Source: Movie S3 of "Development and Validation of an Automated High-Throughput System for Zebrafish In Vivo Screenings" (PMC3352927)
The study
The authors build a robotic platform that dispenses living zebrafish embryos into 96-well plates, adds compounds, incubates, films and analyses them. One of its two assays tests compounds for effects on the heart.

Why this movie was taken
It is an example from the heart assay, showing an embryo treated with 5 µM terfenadine, an antihistamine chosen as a reference compound for the assay. The transgenic embryo expresses copGFP (green) under the myocyte-specific Cmlc2 promoter, so the fluorescence marks heart muscle. By the general protocol, embryos are dispensed at 48 h post-fertilization, kept in compound for 3 h at 28.5 °C, and filmed without anaesthetic at about 27.5 °C with a 10× objective. The image is cropped around the heart. It is a single panel with no labels, clock or scale bar; the paper does not say which chamber is which in this view. The protocol records 512 frames at 30 frames per second; the file has 512 frames.

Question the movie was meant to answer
How does the heart beat, in rate, rhythm and the movement of each chamber, in an embryo exposed to this compound?

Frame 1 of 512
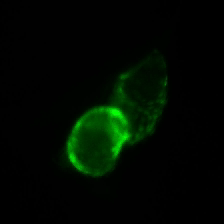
The heart of a zebrafish embryo about two days old is two muscular chambers in series: the atrium fills with venous blood and squeezes it through the atrioventricular canal into the ventricle, which ejects it to the body. Normally, pacemaker cells at the atrial inflow start each beat, the canal delays the impulse, and the ventricle follows one-to-one. CopGFP driven by Cmlc2 marks the cardiomyocytes, so blood and lumen stay dark; it reports where muscle is, not its electrical state.

The compact chamber with the thick, strongly labelled wall is probably the ventricle, and the larger, thin-walled, dimmer sac beside it probably the atrium. The bright muscle where they meet likely includes the atrioventricular junction, partly overlapped in this view.

Terfenadine is known to block the hERG (Kv11.1) potassium channel, which helps repolarize cardiomyocytes. In other zebrafish studies, such block slows the heart and can leave the ventricle refractory when the next atrial impulse arrives, giving two atrial beats per ventricular beat. The movie can test for that.

At this instant the atrium is broadly expanded and the ventricle is rounded around an open lumen, so neither looks fully contracted. One frame cannot reveal rate, rhythm or a drug effect.

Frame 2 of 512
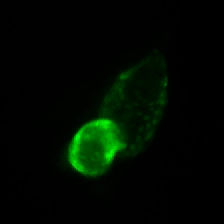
The ventricle is contracting while the atrium relaxes and fills. The ventricle's atrial end has drawn in toward its opposite wall, which does not measurably move, so the chamber has lost about a quarter of its length and the lumen has narrowed inside a thicker, brighter wall. Cardiomyocytes that shorten also thicken, packing existing copGFP into less projected area; new expression could not appear this quickly. An open lumen remains, so ejection may be incomplete.

The atrium has lengthened into the space the ventricle gave up, and its thin wall now bulges beside the junction. It was therefore not yet at its fullest in frame 1. Venous return probably fills it, and the junction's descent may help by stretching the atrium, as suggested in other fish hearts; blood itself is unlabelled.

This opposite movement of the chambers fits normal sequential pumping and supports the earlier chamber identities. It shows that the ventricle can contract under terfenadine, but not whether it answers every atrial beat. The change is too large for one frame interval, so a few frames are probably missing here and the contraction speed cannot be read.

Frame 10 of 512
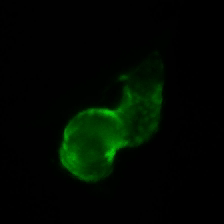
The atrium is now contracting and filling the ventricle, which supports the chamber identities. The ventricle first stayed small with a thick wall, hardly shrinking further, so frame 2 already showed it near its smallest size. The atrium's inflow end then drew in first, and narrowing spread toward the junction, where the atrium is still wide. This order fits an impulse starting at the inflow pacemaker, though the movie shows contraction rather than voltage.

As the atrium narrows, the ventricle's projected area grows by about two thirds within two frames, mostly toward the atrium, and its wall thins and dims as stretched cardiomyocytes spread their copGFP over more area. Blood driven through the canal is the likely cause.

The ventricle did not enlarge before atrial contraction, so this filling depends on the atrial push. The earlier pause could mean a relaxed but unfilled ventricle, or contraction prolonged by delayed repolarization from hERG block; shape alone cannot separate them. In the study's untreated embryo the ventricle also stays near its smallest until the atrium contracts, so the pause is not by itself a drug effect. Whether this atrial beat triggers a ventricular one remains to be seen.

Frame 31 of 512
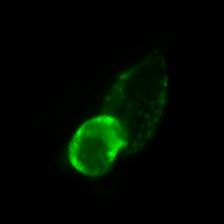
The heart has now shown two atrial beats for one ventricular beat, the pattern expected of 2:1 atrioventricular block. After the first atrial squeeze the atrium relaxed and refilled, but the ventricle did not contract. It gave back about 8% of its projected area as the atrium relaxed, perhaps by backflow, which is common before valves form (PMC2773122), then slowly widened until it was larger than the first squeeze had left it. A second atrial contraction stretched it further, leaving its wall thin and dim. Only then did the ventricle contract to the small, thick-walled state now seen, while the atrium refilled, its inflow end widening before its junctional end.

The repeated filling confirms that the atrial push loads the ventricle, but the slow widening suggests that it also fills passively once opened: the atrium stopped growing meanwhile, as if venous blood were passing through it. The ventricle was therefore mechanically relaxed when it skipped. It could still have been electrically refractory: hERG block prolonging repolarization is the likely explanation, as terfenadine did in isolated zebrafish hearts (PMC7844309). Failed conduction through the canal, perhaps from sodium- or calcium-channel block, would look the same. Further cycles must show whether the ratio is stable.

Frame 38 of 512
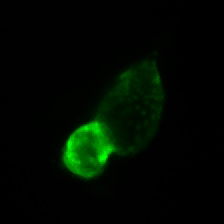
The ventricle is finishing its contraction, and the next atrial beat is just starting. Frame 31 was not yet the ventricle's smallest state: it kept shrinking, fast at first and then slowly, while its wall thickened over a smaller lumen and its atrial face drew away from the atrium. The atrium stretched into that space, so ventricular emptying probably still aided its filling.

Then the atrium's inflow end drew in and shortened, while its junctional end stayed wide or bulged further. Dim spots in its wall, probably individual cardiomyocytes, shifted toward the inflow, as if contracting muscle there were pulling on downstream wall that has yet to shorten. Again this fits a wave from the inflow pacemaker, which appears to fire undisturbed by the ventricle's skips.

The new impulse starts while the ventricle is still small and unfilled. If delayed repolarization keeps its cardiomyocytes refractory, this early arrival would explain a skip, but the ventricle's response has yet to be seen.

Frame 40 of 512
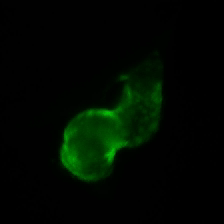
The atrial contraction is now refilling the ventricle, which yields at once. Its wall thins and dims as the lumen widens, so by now its muscle is relaxed enough to be stretched. Most of the expansion is toward the atrium: the ventricle's atrial face and the junction shift that way first, while the far wall moves outward only a little. This reverses the junction's descent during ventricular contraction. Blood entering through the canal probably drives it, helped by the shortening atrium pulling the junction toward itself.

In the atrium, the wall along one side has drawn inward, and its copGFP signal has brightened as its cardiomyocytes shorten and thicken. The junctional end is still broad, so the atrium has not finished emptying.

Mechanical relaxation does not prove electrical recovery. The same rapid filling preceded the earlier skipped beat, so only the ventricle's next move will show whether this impulse was conducted or blocked.

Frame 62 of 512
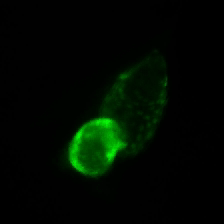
The heart has repeated the 2:1 sequence, so the block now looks like a stable rhythm rather than one dropped beat. The atrial squeeze of frame 40 went unanswered: the atrium refilled, while the ventricle recoiled slightly and then rounded up, ending the skip about 10% larger in projected area than the squeeze had left it. A second atrial contraction then stretched the ventricle to its largest, thinnest-walled state, and only then did it contract to the thick-walled chamber now seen.

During that second atrial beat, the inflow end reopened while muscle nearer the junction was still narrowed, and the boundary then moved toward the junction. Relaxation therefore follows the same path as contraction, further support for an inflow pacemaker.

Frame 62 most resembles frame 32, so a full cycle takes about 30 frames. At the recorded 30 frames per second, that is about one second, or roughly 60 ventricular and 120 atrial beats per minute. The blocked impulse thus comes about half a second after the last one that was answered. Such regular alternation favours a ventricle still refractory at every other impulse, probably through hERG block, though a regular 2:1 failure in the canal remains possible.

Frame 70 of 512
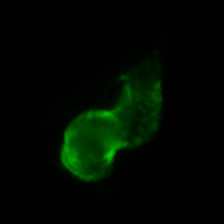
The third cycle has begun as the earlier two did: the ventricle finishes contracting, then a new atrial beat refills it. At first the ventricle's wall kept thickening over a shrinking lumen, while the whole chamber slid slowly away from the atrium. Its shortening muscle probably pulls the junction along, helping hold the atrium long and full.

The atrium's inflow end then shortened and rounded. Next the side wall buckled inward, and this narrowing has now reached the junction, leaving a sharp waist between the chambers. Ventricular filling came abruptly: its atrial face bulged toward the atrium first, and the chamber then ballooned as its wall thinned and dimmed. There was again little sign of refilling before the atrial push.

This squeeze arrives about as long after the start of the cycle as the matching one before it, so the inflow pacemaker appears regular. By that sequence this should be the unanswered beat, but the ventricle has only been stretched so far, so a third skip is not yet shown.

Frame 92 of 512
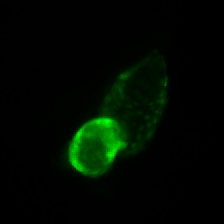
The heart has completed a third 2:1 cycle: the ventricle skipped the first atrial beat and answered the second. After the first squeeze the atrium refilled from its inflow end, though only to about five sixths of the size it reaches after a ventricular contraction; without the junction's descent it is probably stretched less. The ventricle meanwhile kept widening. The next atrial beat stretched the ventricle to its thinnest-walled state. It then began shortening while muscle at the atrium's junctional end was still narrowed, and is now small and thick-walled.

As in the earlier skips, a bright band of muscle crossed the ventricle's atrial end, setting off a dark pocket beside the atrium. It faded as the next filling stretched it, but pocket and border returned as the ventricle reached its largest. This is probably the atrioventricular canal's collar. Because it shows in both beats, it says little about where the impulse fails: it may be contracting canal muscle or a passive fold.

The two atrial squeezes lie half a cycle apart, supporting a regular pacemaker whose alternate impulses fail to make the ventricle contract.

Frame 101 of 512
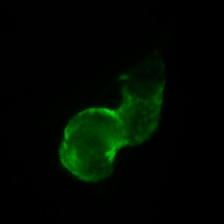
The fourth cycle is starting on schedule: the ventricle ends its contraction and an atrial squeeze reopens it, about 30 frames after the matching moment in the last cycle. The ventricle first shrank only slightly, its wall thickening inward, until the atrium's inflow end blunted and shortened.

Filling then began at the canal. The ventricle's atrial face opened into a funnel toward the atrium while its far wall was still thick and bright; the whole chamber then ballooned and that wall thinned. Incoming blood probably stretches muscle around the canal first, although earlier relaxation there would look similar.

A patch of ventricular muscle in the angle between the chambers stays among the brightest parts of the wall throughout. It is probably inner-curvature or canal muscle, whose cells are more cuboidal than the flattened cells of the outer curvature in zebrafish (PMC13106787). It is not a fixed hinge: it slides away from the atrium with the contracting ventricle, then swings back and dims by about a quarter as filling stretches it.

The ventricle is so far only being stretched; another skip has yet to be shown.

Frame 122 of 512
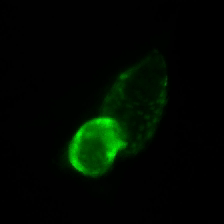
The heart has completed a fourth 2:1 cycle of unchanged length, so the block is stable across the movie so far. The ventricle skipped the first atrial squeeze, was stretched thin by the second, and then contracted quickly while the atrium's inflow end reopened ahead of its junctional end.

During the skip, the bright band returned across the ventricle's atrial end and persisted until the next filling blurred and dimmed it. It was back, bordering a dim cap, once the ventricle was at its largest and starting its answered contraction. Because it appears in both kinds of beat, it cannot show where the impulse stalls; it may be contracting canal muscle, or a fold that forms whenever filling through the canal stops.

Meanwhile, the ventricle's far wall kept moving slowly outward, and its bright patch faded even with the atrium refilled; the chamber's projected area grew by almost a fifth from its low point. This muscle was therefore probably still relaxing, or being stretched by blood flowing passively through the canal. Late relaxation would fit prolonged repolarization from hERG block, leaving cells refractory to the first impulse but recovered for the second, though motion alone cannot prove it.

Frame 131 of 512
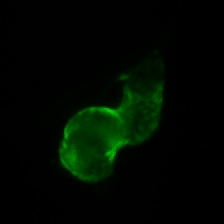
The fifth cycle has begun: the ventricle finishes a slow contraction, then the first atrial squeeze refills it. For most of the interval the ventricle barely changes its outline, but its wall thickens inward and narrows the lumen. Its cardiomyocytes are therefore probably still shortening or holding tension, with no spontaneous refilling before the atrial push.

The atrium's inflow end then blunts and brightens. The ventricle's atrial face is drawn out toward the atrium, and within a few frames the whole ventricle balloons, its wall thinning and dimming. By now the atrium's middle has buckled inward and brightened, while the inflow end is dim again and its junctional end is still broad. Contraction thus seems to travel as a band, with inflow muscle already relaxing behind it, which would drive blood toward the canal; changing overlap could contribute to the dimming.

This filling again comes about 30 frames after its counterpart, so the pacemaker remains regular. By precedent this impulse should go unanswered, but the ventricle's response is not yet visible.

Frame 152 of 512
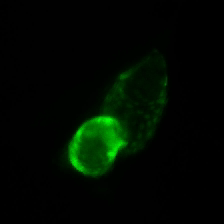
The heart completes a fifth 2:1 cycle about 30 frames after the fourth: the ventricle skips the first atrial squeeze, is stretched thin by the second, then contracts.

During the skip, the band across the ventricle's atrial end forms as the atrium refills. It first appears as a haze beside the inner-curvature muscle, then sharpens until it reaches the opposite wall. The ventricle shrinks by only about 7% as the atrium relaxes, so closure of this canal region may limit backflow, but it then grows again by about a sixth before the next squeeze, so the canal probably reopens enough to let blood in. Late appearance of the band fits slow conduction into canal muscle, but also passive folding as atrial pressure falls.

In the answered beat, the ventricle's far wall starts moving inward while the atrial face is still being pushed or drawn toward the atrium, about two frames before that face turns back. The first squeeze moved the atrial face just as far without shifting the far wall this way, so early contraction there is possible, although the whole chamber may simply be carried toward the atrium. Both walls then close together, and most of the shortening comes from the atrial face, which starts to descend while the atrium's junctional end is still narrowed.

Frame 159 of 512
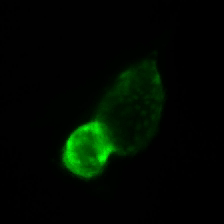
The sixth cycle is beginning: the ventricle ends its contraction just as the next atrial impulse arrives, about 30 frames after the matching moment in the last cycle. As before, the ventricle's wall thickens inward over a shrinking lumen, while the chamber slides away from the atrium. Its atrial face travels about three times as far as its far wall, so it is both shortening and being displaced, and the bright inner-curvature muscle slides along with it.

The atrium's inflow end then abruptly blunts, leaving a faint tip, and the wall beside it brightens. Downstream, the atrium's side wall bulges outward, probably because blood is being pushed into muscle that has not yet contracted. The ventricle shifts a little farther away at this moment but shows no clear refilling, so the canal has probably not yet admitted much blood. Whether the ventricle skips this impulse is not yet shown.

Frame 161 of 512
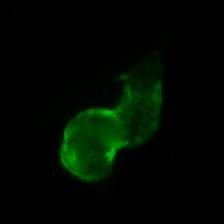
The atrium is now driving its load through the canal, and the ventricle reopens within two frames. Filling again begins at the canal: the ventricle's atrial face first opens into a smooth funnel while the far wall is still thick and bright, then the whole chamber rounds and that wall thins and dims. Both edges of the junction shift toward the atrium, while the far wall moves outward only slightly.

In the atrium, the inflow end has dimmed as the middle buckles inward and brightens, and the bright muscle on the opposite wall shifts toward the junction. This supports a contraction band travelling downstream, with relaxation close behind it.

The ventricle's outer shoulder beside the canal, smooth and dim during fast opening, now shows a bright strip. It is probably stretched wall turned edge-on, blurred earlier by its speed; early contraction there cannot be excluded, but the ventricle is still expanding. Whether it skips this impulse remains unseen.

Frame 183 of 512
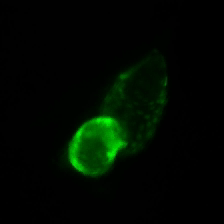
The heart completes a sixth 2:1 cycle, about 31 frames after the last, so the ventricle is still missing every second impulse with no drift toward recovery or more severe block. After the first squeeze the atrium refills quickly but not to its full size, while the ventricle's far wall creeps outward, thinning and dimming, and the chamber slowly grows. The second squeeze stretches the ventricle to its largest, about 2.4 times its smallest projected area. It then contracts in the order seen in the fifth cycle: the far wall starts inward while the atrial face is still advancing, then the face turns back within about two frames, with a crease still separating the reopened inflow from the atrium's junctional end. As the face descends, the atrium lengthens.

The band at the ventricle's atrial end sharpens during the skip and fades as the second filling begins. The dim cap and its border are back once the ventricle is at its largest, and in the contracted ventricle a broader bright zone still borders a dim cap beside the atrium. They are therefore not unique to unanswered beats. They may be canal tissue closing or folding whenever forward flow stops, which makes the band weak evidence for where the impulse fails.

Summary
The embryonic heart pumps in series: the atrium squeezes blood into the ventricle, which then ejects it. Cmlc2-driven copGFP marks the muscle; blood and voltage are unseen.

In this terfenadine-treated embryo, the atrium beat regularly but the ventricle answered only every second beat. Atrial contraction started at the inflow end and spread to the junction, with relaxation following the same path, which fits an inflow pacemaker. The first squeeze of each cycle reopened the small, thick-walled ventricle (by frames 10, 40, 70, 101, 131 and 161). The atrium then partly refilled, while the relaxed ventricle recoiled slightly and went on widening slowly. A second squeeze stretched it to its thinnest, about 2.4 times its smallest projected area, and only then did it contract (small again at frames 31, 62, 92, 122, 152 and 183).

The same alternation continues unchanged to the end of the file, through 15 full cycles of 30–31 frames. The likely cause is hERG block prolonging ventricular repolarization, so that every other impulse meets refractory muscle; failed conduction through the canal remains possible.

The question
The movie answers it clearly for rate, rhythm and chamber movement, less so for cause. The rhythm is regular 2:1 atrioventricular block. Frame 131 shows the first squeeze filling the ventricle, and the near-identical contracted states at frames 92 and 183 show the repeat. The atrium shortens as a travelling band; the ventricle still contracts strongly, reaching one of its smallest states at frame 38.

At the recorded 30 frames per second, the ventricle beats about 59 times per minute and the atrium about 118. Apart from a few frames probably missing after the first, the frames run evenly without repeats. The study's untreated embryo (Movie S1) beats 1:1 at about 159 per minute, so here the atrium is about a quarter slower and the ventricle nearly two thirds slower. These are single embryos, and this one was not filmed before treatment, so the movie alone cannot prove that terfenadine caused the block. Other work supports it: 100 nM terfenadine lengthened the action potential by 58% and gave 2:1 block in paced, explanted embryonic zebrafish hearts (PMC7844309).

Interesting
1. The blocked impulse comes about 0.5 s after the answered one, the next at about 1 s. Refractoriness lasting between these times would explain the rhythm; in the hERG-deficient *breakdance* mutant, which also shows 2:1 block, action potentials last about 0.6 s (PMC7844309). That the ventricle stays small until the atrium opens it (frames 31–38, 122–131) is not itself evidence of prolonged contraction, because the untreated ventricle does the same. Voltage and calcium imaging, with a dose series and a selective hERG blocker, would test this.

2. In each skip the ventricle first loses about 8% of its projected area, then gains about a fifth before the next squeeze, while the atrium stays at about five sixths of its full size. Passive filling through the atrium, late relaxation, or both could explain it. The bright band and dim cap at the canal appear in both kinds of beat (frames 110 and 177), so they do not locate the block. Tracking red blood cells and calcium imaging of the canal would help.

3. In answered beats, the ventricle's far wall starts inward about two frames before its atrial face turns back (frames 145–147, 176–178), but not after the first squeeze. Early far-wall contraction, or the chamber being carried toward the atrium, could explain it. Confidence is moderate for the order, low for the cause; optical mapping against wall strain would decide.

